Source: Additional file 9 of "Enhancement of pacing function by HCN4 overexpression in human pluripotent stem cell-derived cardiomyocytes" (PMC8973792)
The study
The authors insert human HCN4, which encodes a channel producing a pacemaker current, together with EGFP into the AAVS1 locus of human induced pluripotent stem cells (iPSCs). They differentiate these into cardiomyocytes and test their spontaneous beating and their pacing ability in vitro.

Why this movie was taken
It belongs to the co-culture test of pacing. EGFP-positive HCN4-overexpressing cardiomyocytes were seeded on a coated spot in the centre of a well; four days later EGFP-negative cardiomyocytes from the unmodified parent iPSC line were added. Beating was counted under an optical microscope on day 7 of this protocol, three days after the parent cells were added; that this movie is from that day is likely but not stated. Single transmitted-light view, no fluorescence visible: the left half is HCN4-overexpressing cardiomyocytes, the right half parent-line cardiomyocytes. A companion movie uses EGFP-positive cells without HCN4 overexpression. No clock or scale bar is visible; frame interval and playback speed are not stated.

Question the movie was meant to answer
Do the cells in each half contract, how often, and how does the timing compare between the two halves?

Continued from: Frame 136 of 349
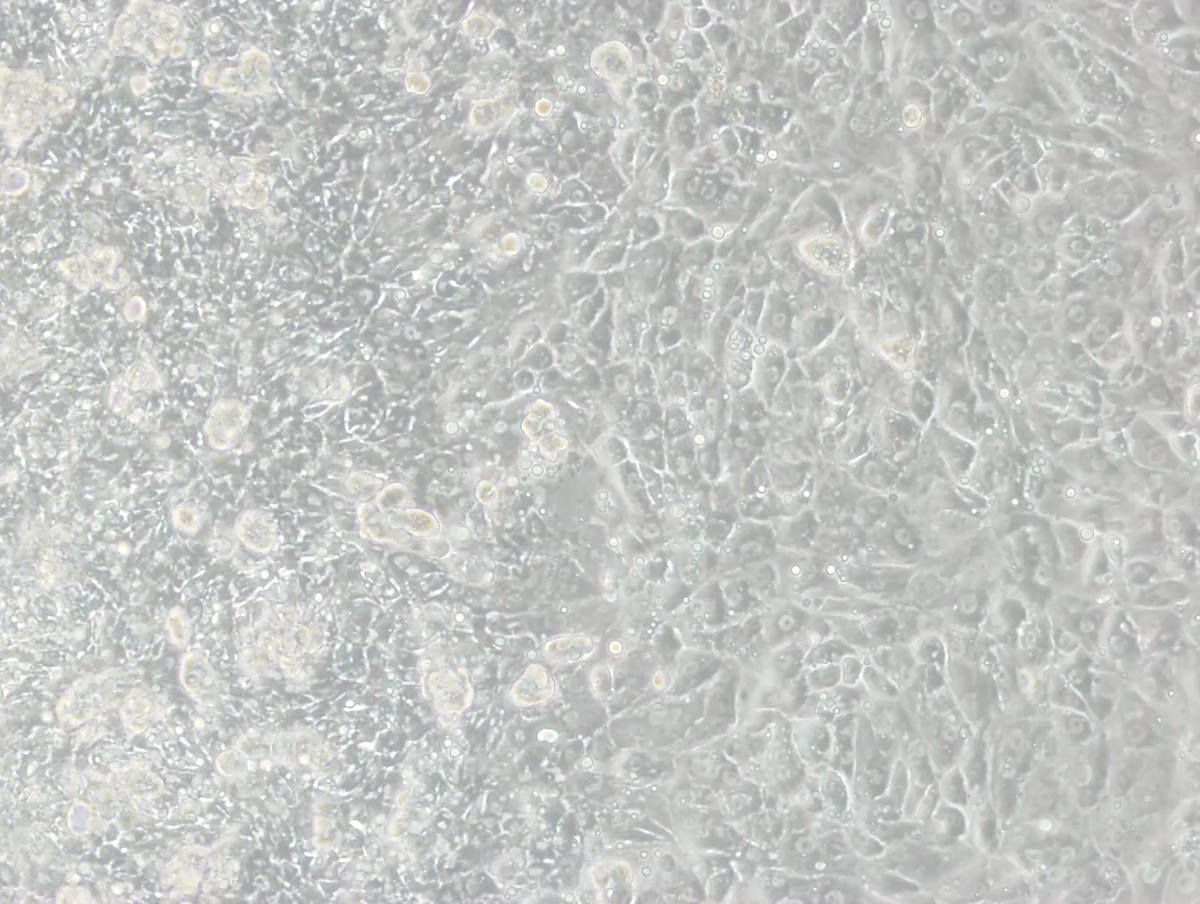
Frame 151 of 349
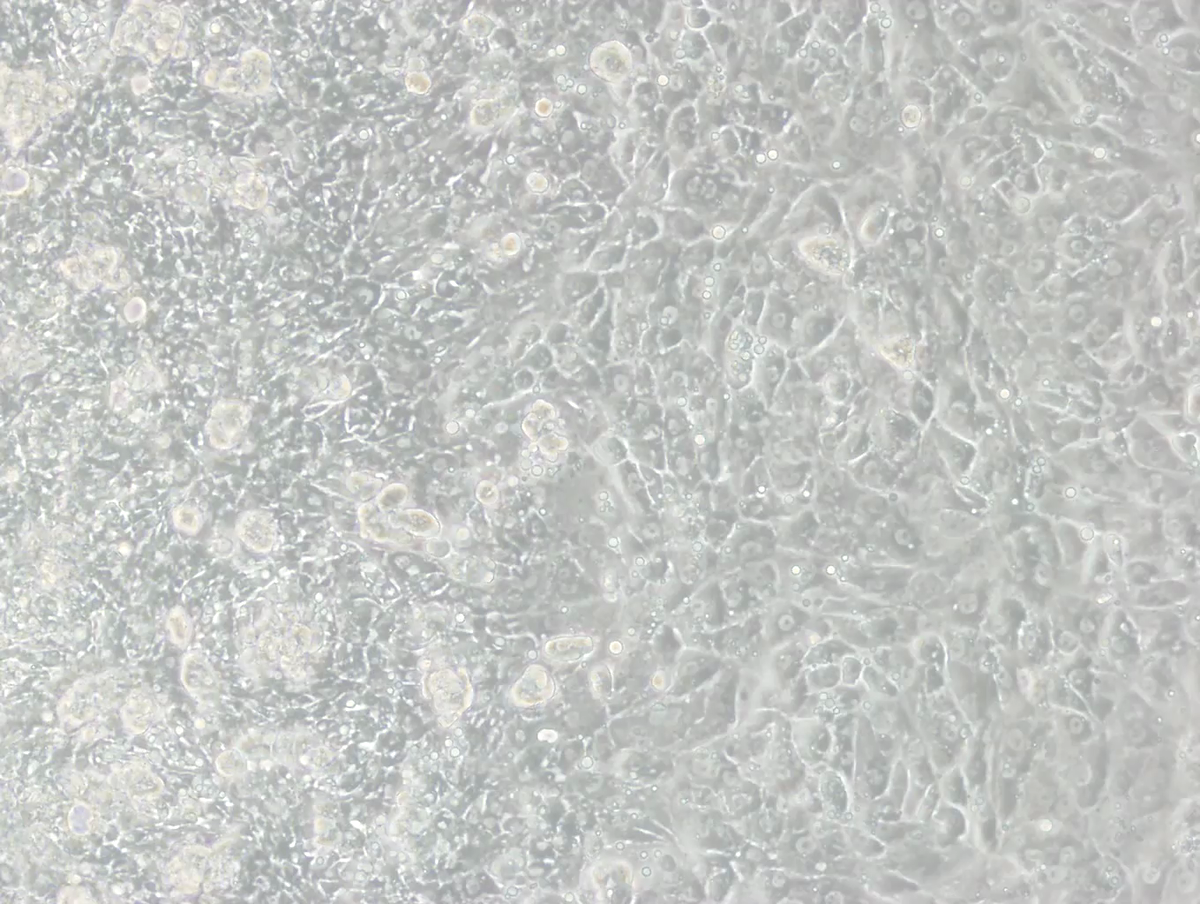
Both populations finish relaxing and rest. The HCN4-overexpressing sheet returns from its small late swing by frame 142, the parent cells lose the last of their shortening at the same time, and both halves hold the resting layout to frame 151. The movement at frame 136 was therefore the tail of the beat that began near frame 117, and the recoil that follows is elastic, as cross-bridges detach and stretched contacts and matrix restore the sheet.

Rest in both halves at once is again what a shared rhythm gives. At the interval of about 38 frames kept so far, the next beat is due at about frame 155. Meanwhile the HCN4 cells are probably drifting toward threshold, with funny current as one likely contributor.

The parent cells do not beat by themselves in the gap, so the movie still gives them no rhythm separate from that of the HCN4 cells.

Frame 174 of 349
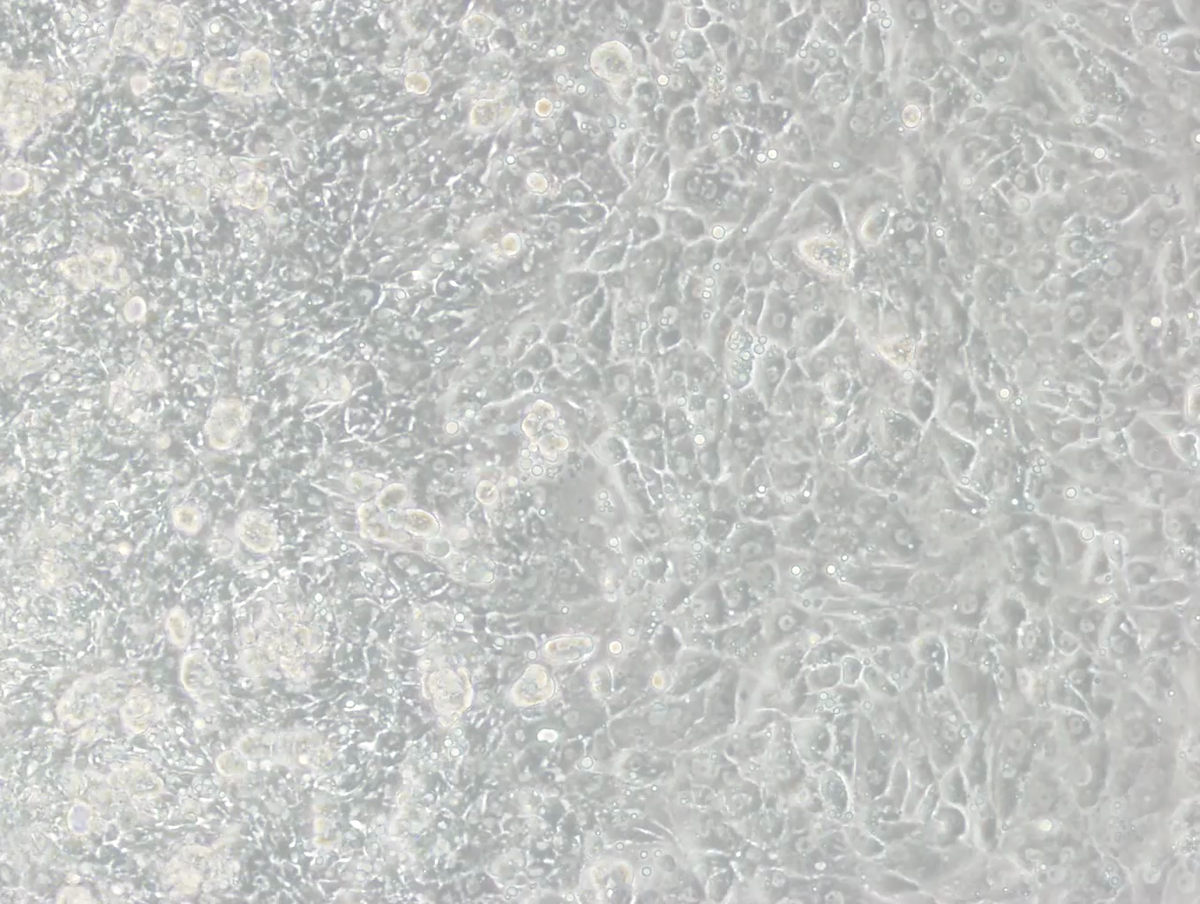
Both populations beat a fifth time, on schedule. At frame 155 the HCN4-overexpressing sheet has made more than four fifths of its movement toward the border, while the far parent cells have made less than half of theirs. At frame 162 both are fully shortened. At frame 168 HCN4 cells near the border have already passed their resting place on the way out, deeper ones are scattered around it, and the parent cells keep about two thirds to three quarters of their shortening. By frame 174 both are almost relaxed.

The large late swing seen in earlier beats falls between these pictures, so the sheet looks calmer although it contracts as fully as before. As at frame 117, the far parent cells trail the HCN4 side at the start of the beat, which supports spread of excitation into the parent sheet or slower shortening there.

The start comes 38 frames after frame 117. A steady interval fits pacemaker-like firing, with HCN4 current a likely but unmeasured contributor.

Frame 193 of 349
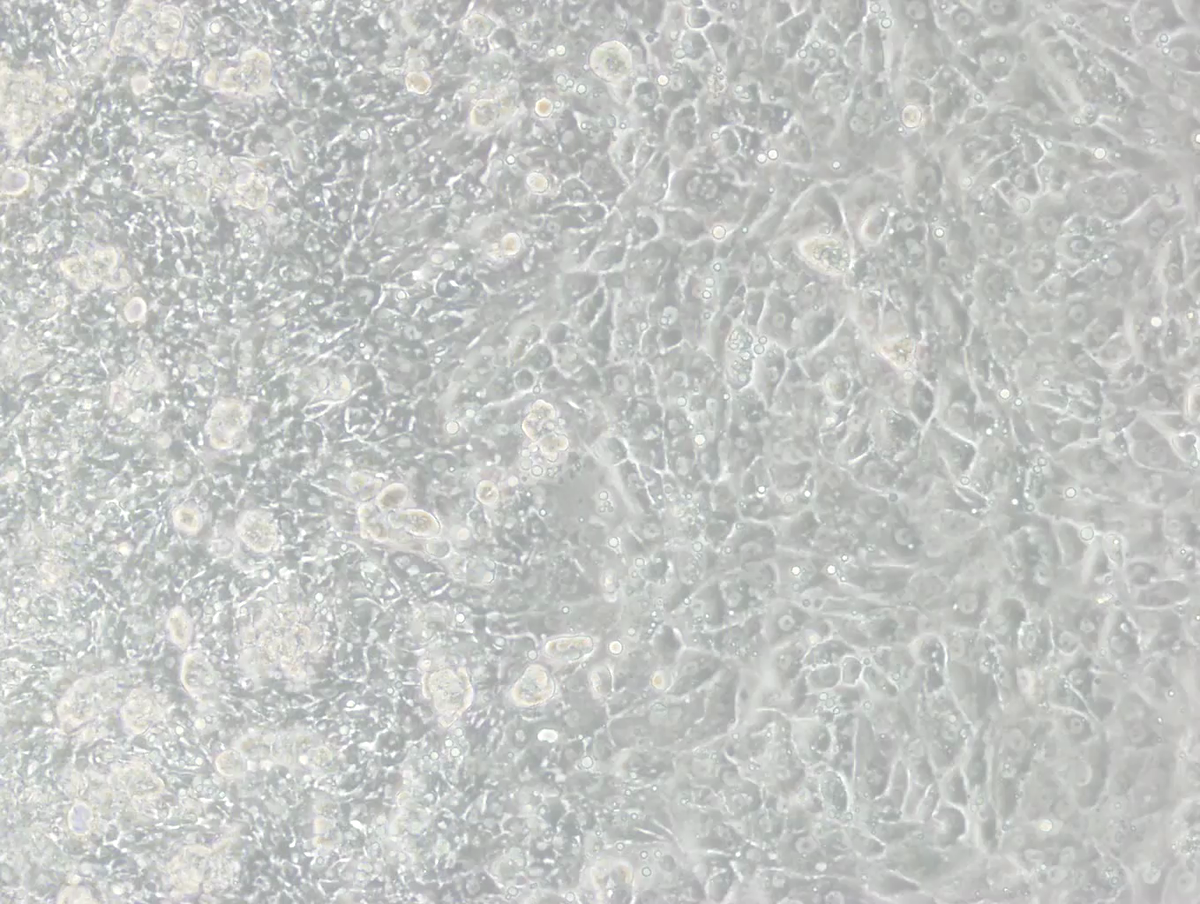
Both populations finish relaxing and then rest. The small remainder of the fifth beat is gone from the HCN4-overexpressing sheet and the parent cells by frame 181, and neither half moves again through frame 193. Calcium has been cleared and the sheet lies in the layout it takes up after every beat, so these contractions leave no lasting displacement over this short recording.

Slight contrast changes among granules and borders of the parent cells around frame 193 come without displacement and are not contraction.

The pause is the diastolic part of a cycle of about 38 frames, and the next beat is due at about this point. During it, funny current through HCN4 is probably one of the inward currents bringing the HCN4 cells to threshold. The parent cells remain quiet for as long as the HCN4 cells do, as they would if they were waiting for a signal from across the border or had a slower rhythm of their own.

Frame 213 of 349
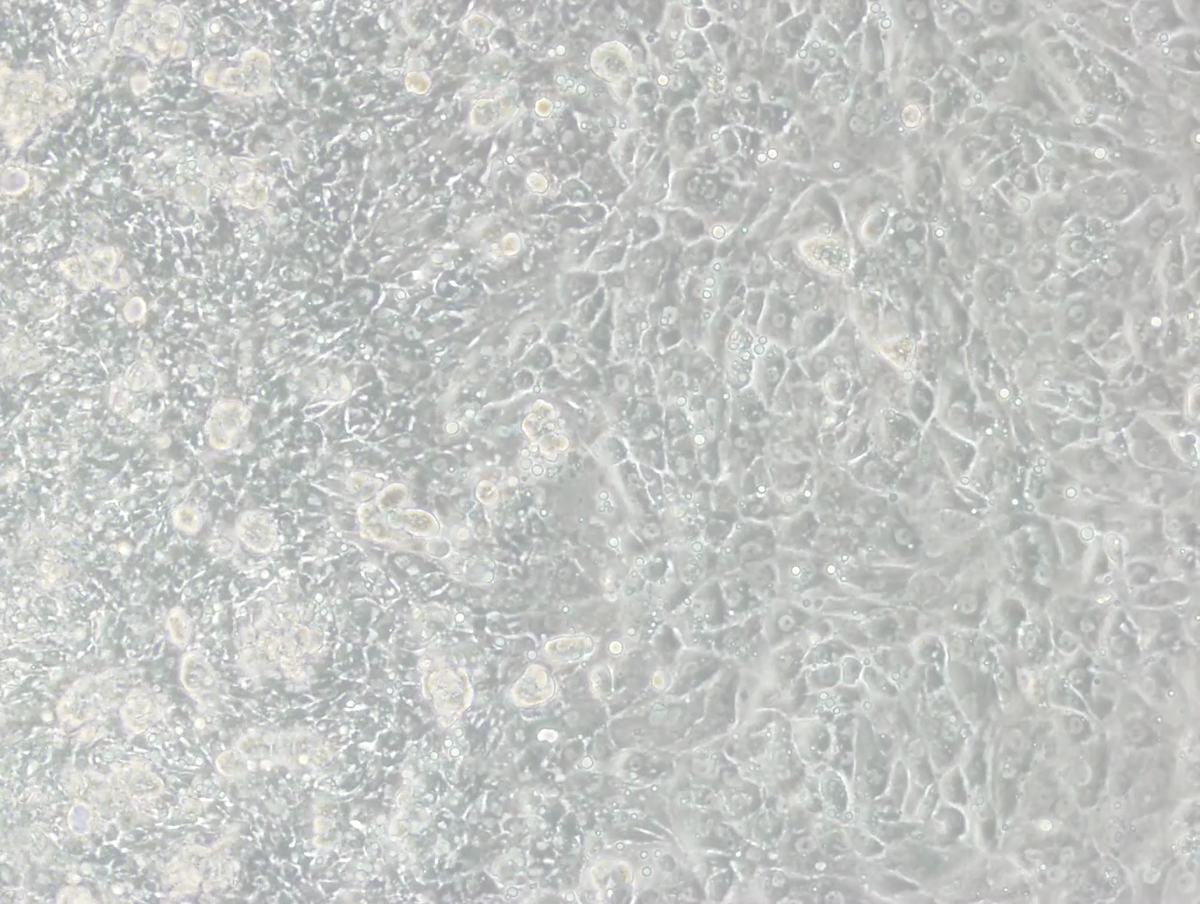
Both populations beat a sixth time. At frame 194 the HCN4-overexpressing sheet is fully drawn toward the border, while the far parent cells have reached only about three fifths of their shortening; at frame 200 both are at their peak. At frame 206 the HCN4 sheet swings away from the border, past its resting place, with the parent cells still more than half shortened. By frame 213 both are almost home.

Once more the far parent cells lag at the start and hold on longer at the end. A lag in the same direction on successive beats fits excitation passing from the HCN4 side into the parent sheet, although slower contraction in the flat parent cells is not excluded.

The start falls 39 frames after frame 155, so the interval is unchanged. Calcium release, shortening and recoil repeat in the same pattern, and the parent cells match each HCN4 beat with one of their own. HCN4 current would help the HCN4 cells fire first, but this movie cannot measure it.

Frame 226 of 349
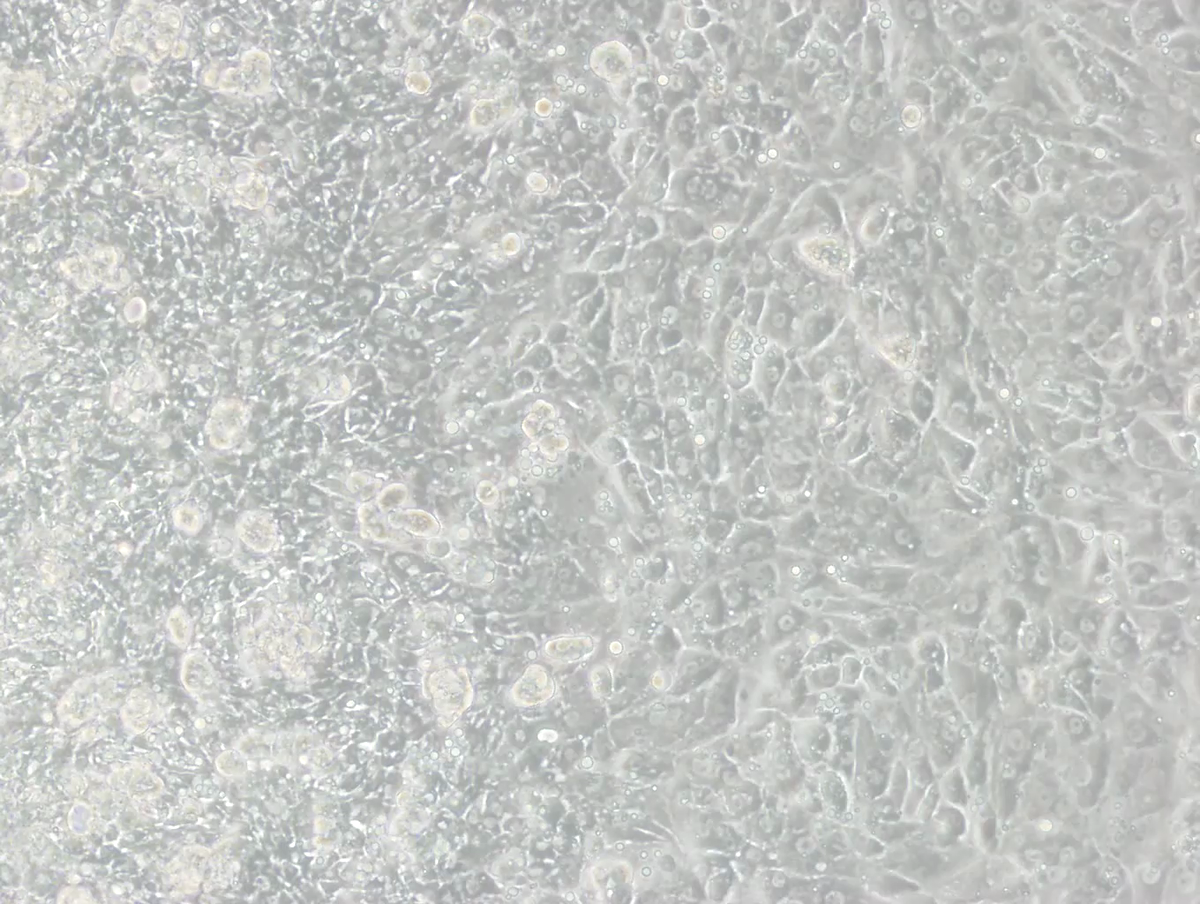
Both populations rest through this interval. The last trace of the sixth beat is gone by frame 219, and from there to frame 226 neither the HCN4-overexpressing sheet nor the parent cells show any displacement, including in the border zone where depolarisation would have to cross.

This is the diastolic part of a regular cycle of about 38 frames, with the next beat due at about frame 232. The cells have relaxed to the same layout as before each previous beat. Funny current through HCN4 is probably helping to depolarise the HCN4 cells, but stillness cannot show it.

The parent cells' silence is as informative as their beats. In none of the pauses so far have they contracted alone, so any rhythm of their own is either slower than the shared one or reset by each shared beat.

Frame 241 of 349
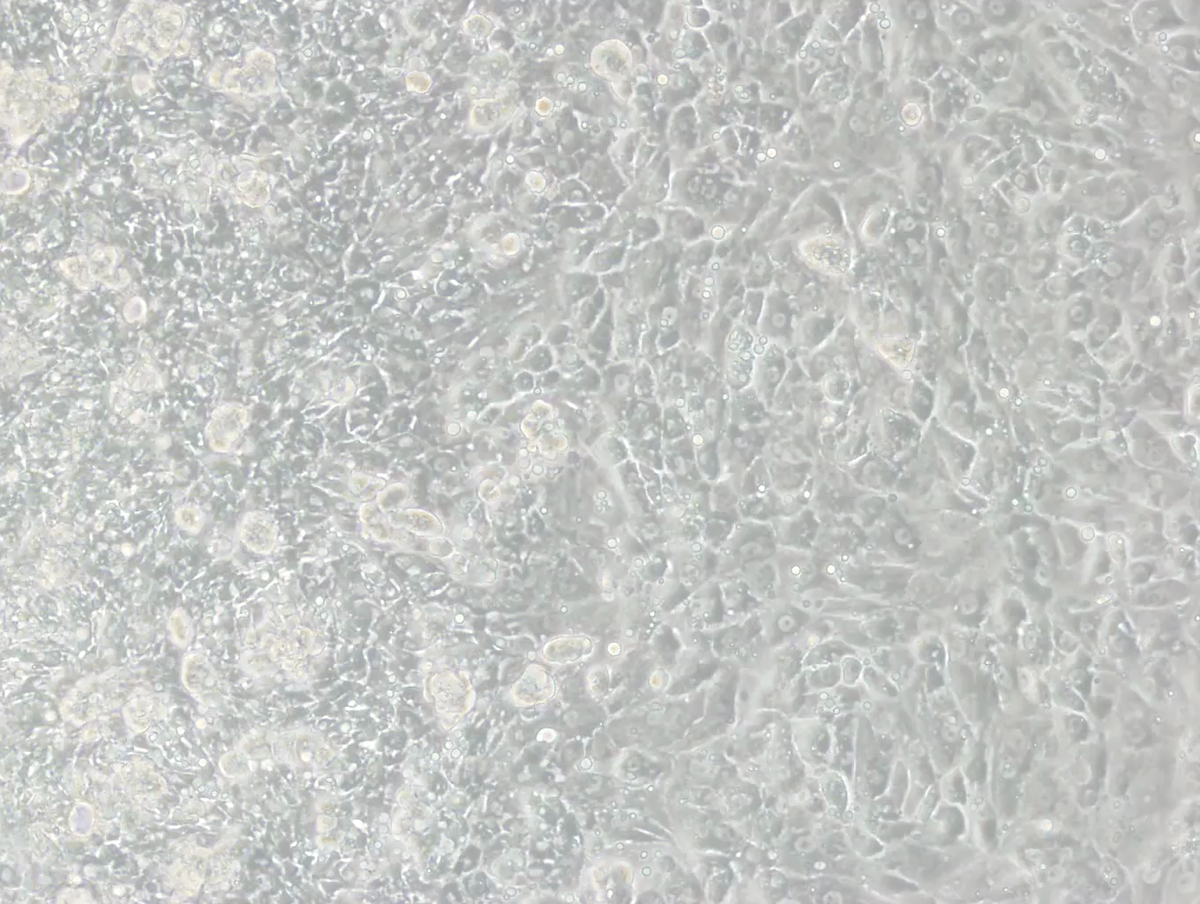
Both populations beat a seventh time. At frame 232 the HCN4-overexpressing sheet is fully drawn toward the border and the parent cells just across it are drawn back toward it, while the far parent cells have made about three quarters of their movement. By frame 239 the far parent cells are fully shortened too, and both halves are still contracted at frame 241.

The movement of HCN4 cells toward the parent cells is the main, early phase of each beat, when the tissue shortens toward the border. The swing the other way comes later, as the near-border cells let go. The shift seen here is therefore a contraction and not a movement in the wrong direction.

The start is 38 frames after frame 194, so the rhythm remains steady. Calcium-driven shortening in both halves within the same few frames, with the far parent cells slightly behind, fits coupling across the border. A pacemaker role for HCN4 current is plausible and unmeasured.

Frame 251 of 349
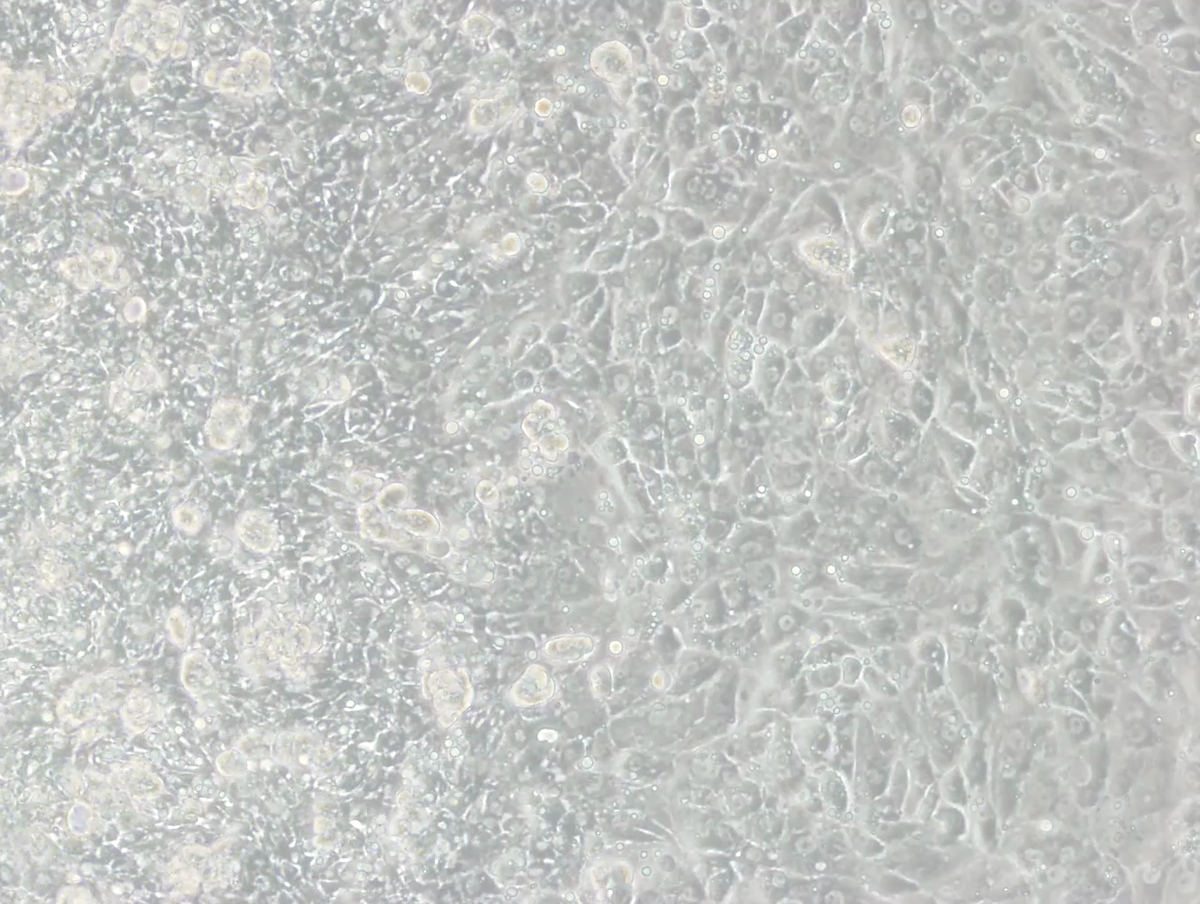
Both populations end the seventh beat. They stay shortened through frame 244. At frame 245 the HCN4-overexpressing sheet swings away from the border, well past its resting place, while the parent cells have lost about half of their shortening. By frame 251 both are almost back at rest.

The swing is among the largest so far, probably because the picture catches it near its peak. It is a release phase: HCN4 cells near the border relax first and the sheet is pulled the other way, probably by denser HCN4 tissue deeper in the spot or outside the view that is still shortened. Recoil within the next few frames fits calcium clearance and detachment of cross-bridges.

The parent cells relax more slowly and without such a swing, perhaps because the flat layer holds more firmly to its substrate or has no dense mass pulling on it. Both halves still complete the beat together. The late swing falls 39 frames after the one at frame 206, in line with a regular rhythm.

